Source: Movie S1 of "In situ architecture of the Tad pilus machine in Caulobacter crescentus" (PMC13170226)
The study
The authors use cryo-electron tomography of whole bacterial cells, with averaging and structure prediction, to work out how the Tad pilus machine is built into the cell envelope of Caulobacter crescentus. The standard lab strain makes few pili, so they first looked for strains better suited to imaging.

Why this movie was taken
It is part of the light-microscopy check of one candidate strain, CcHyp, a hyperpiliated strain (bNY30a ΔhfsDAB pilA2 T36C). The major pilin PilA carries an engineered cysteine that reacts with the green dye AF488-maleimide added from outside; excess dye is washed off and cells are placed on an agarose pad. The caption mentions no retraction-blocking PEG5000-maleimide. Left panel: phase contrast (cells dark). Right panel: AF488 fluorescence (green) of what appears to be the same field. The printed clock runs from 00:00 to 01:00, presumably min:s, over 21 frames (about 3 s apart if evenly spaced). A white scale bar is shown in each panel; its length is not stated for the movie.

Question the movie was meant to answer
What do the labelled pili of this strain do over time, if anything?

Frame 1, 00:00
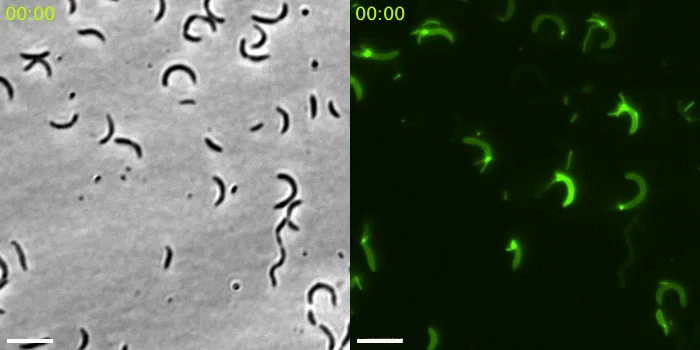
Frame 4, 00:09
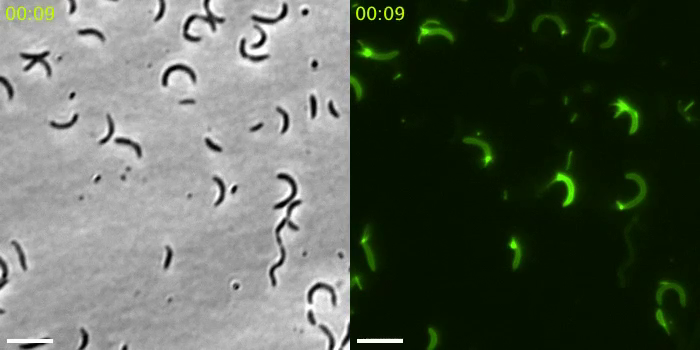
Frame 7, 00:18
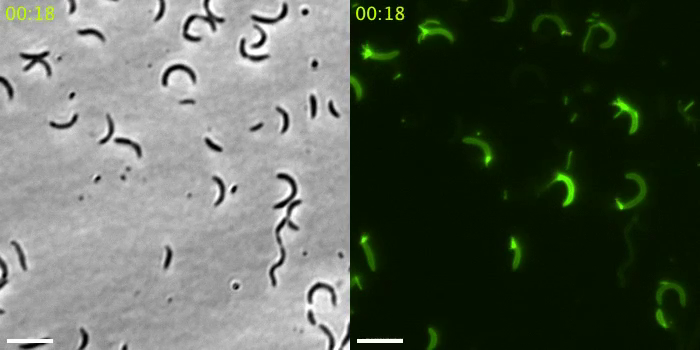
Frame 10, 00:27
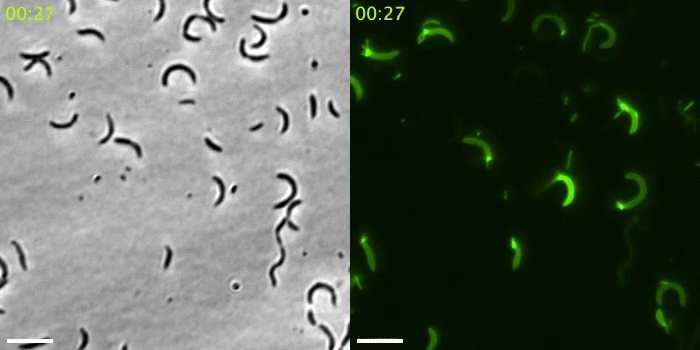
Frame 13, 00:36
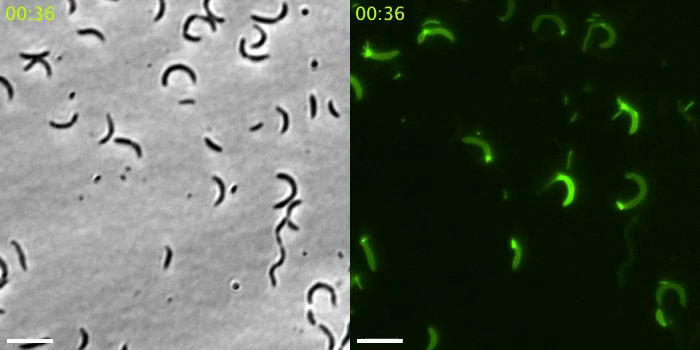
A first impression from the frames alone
The Y tuft may be a pilus trunk that branches away from the pole, so some 'growth' and 'loss' could be unzipping and zipping. Seen: the phase-dark body appears to cover only the lower, roughly straight part of the labelled shape. A thick labelled segment, nearly as bright as the body, leaves it at a sharp angle, with a brighter spot near the bend. The arms splay from this segment; late in the movie the side arm joins it partway along, not at the bend. Inference: the bend would be the true pole and the segment a lateral bundle of pili. If so, the side arm's slow lengthening could be a fibre peeling off the trunk, and the lost leftward fibre could have folded back into it, with no change in subunit number. The notes read these changes only as extension and retraction. Panel registration and resolution limit confidence.

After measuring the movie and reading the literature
Angled "pilus trunk" is mostly bent cell body
In this one Y-shaped bacterium the bright angled segment is mostly its own curved body with a short, shrinking tuft of pili at the tip, and the tuft loses more label than zipping of filaments into a bundle would explain, although the cause of the loss was not tested directly.

The proposal was that the Y-shaped cell ends at a bend and that the angled segment above it is a trunk of bundled pili from which fibres peel. It concerns one cell. No membrane stain, super-resolution or raw data exist here, so the mechanism stays untested; I could check where the cell ends, where arms point, and whether label is conserved.

The premise fails in the phase image. The dark outline bends with the fluorescence and continues about 1.1 µm along the angled segment. The brightest spot is about 0.25 µm beyond the phase pole, with registration good to about 0.1 µm; the spot at the bend is inside the body.

Part of the observation survives. A labelled stub projects past the pole, 1.5-1.6 µm in frames 5-7 and 0.8 µm at frame 21, against 0.22 µm of blur at the other pole. The upper arm's line misses the pole by 0.4-1.0 µm in 17 of 18 later frames. Simulated straight polar pili exceed 0.4 µm in only 17% of 200 trials, so this arm is bent or runs alongside others for a while; I cannot tell which. The side arm, central to the peeling idea, points to the pole within 0.2 µm in 18 of 18 frames.

The label balance is against zipping as the main cause. When I moved the leftward fibre's light into the stub, with clipping, the core brightened; in the movie it dimmed. While the side arm later lengthens, the rest of the tuft loses 3.2-10.9 times what the arm gains. A detached filament stays at 1.02, so bleaching is unlikely. Light falls at 7 of 8 bright-tufted poles and rises at one.

Some evidence does not help retraction. The cell regains only 29%, then 6%, of the lost label. Bodies brighten slightly in all seven cells with falling tufts, but also in 7 of 10 without bright tufts, so that is not specific. Focus change probably contributes, and compressed display video cannot give subunit counts.

I infer ordinary retraction of several polar pili with re-extension of one, which the paper states for this strain. Its Fig 1B shows a forked stem collapsing to a phase-visible pole, and its tomograms show pili from separate machines. Bundled Tad-family pili are known from S. meliloti by TEM. What remains is a negative check of zipping in one cell, with a short passive bundle not excluded. Low interest.

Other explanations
(1) Zipping and unzipping with total label conserved, as the main cause. About 5%. For: after frame 11 the stub dims while the side arm gains about 960 units. Against: non-arm loss is 3.2-10.9 times the arm gain; on fibre loss the core fell to 8,511, against 11,300 for a simulated zip with clipping; clipping hid about 770 units (unclipped 24,137, clipped 23,366), not the real 6,392.
(2) Pili leaving the focal plane. About 12% as main cause, likely a contributor. For: incomplete recovery of label in the cell; arms pivot. Against: stub loss continues for about 45 s while the cell and detached filament stay steady.
(3) A short lateral bundle exists but does not drive the length changes; compatible with the best explanation. About 30%. For: upper arm leaves the stub 0.4-1.0 µm out, beyond most simulated straight pili. Against: a bent pilus gives the same picture; pili drawn in Fig 2B bend and cross. Not separable at this resolution.
(4) Bleaching or misregistration. Under 3%: filament control 1.02; results hold at 0.5-2.5 px.

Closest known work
Nearest opened: PMC13170226 (the source; text passages and figures): same strain and movie; reports extension and retraction and pictures a forked stem. Left over here: the pole position in one cell and a label balance against zipping, a negative check and not a new phenomenon.
PMC6581867 (opened, passages): C. crescentus Tad pili in repeated extension-retraction cycles; no bundle passage found.
PMC12019362, PMC12607857 (opened, passages): cell-body fluorescence from retracted labelled pilin; NA1000; no pilus bundles in passages returned.
PMC11067988 (opened, passages): bNY30a Tad pilus structure and labelling; no pilus bundles in passages returned.
PMC10934763 (opened, passages): type IVc pili of S. meliloti often in bundles by TEM. Same: lateral association in the family. Differs: fixed, other species, no dynamics.
PMC8213720 (opened, passages): Acinetobacter pilus labelling; nothing on bundles.
PMC4810605, PMC12114550 (not opened): EPEC bundle-forming pili.
Ten searches were used; none returned a title or opening on live zipping of Tad pili; open PMC only.

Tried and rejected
Misregistration as the cause of the stub: rejected, stub remains after correction, other pole gives 0.22 µm blur. Bleaching: no sign in the filament box. Duplicates and drift: none material. Saturation: up to 11 pixels >=250 in the cell window; its effect was simulated and is too small. Body brightening as proof of pilin return: rejected, 7 of 10 untufted bodies also rise. First other-cell boxes were mixed (0.58-1.12, tufts or neighbours included) and one near-empty debris box was discarded. Two overlapping bodies near (16,271) and (38,259) were left out of the 8-pole and 10-body counts; some counted pole regions include nearby filaments. Straight overlapping pili as the full account of the upper arm: unlikely, 17% of simulations exceed 0.4 µm. Left-fibre fits pixel-quantised, not used; side-arm fits in frames 1-3 unreliable.

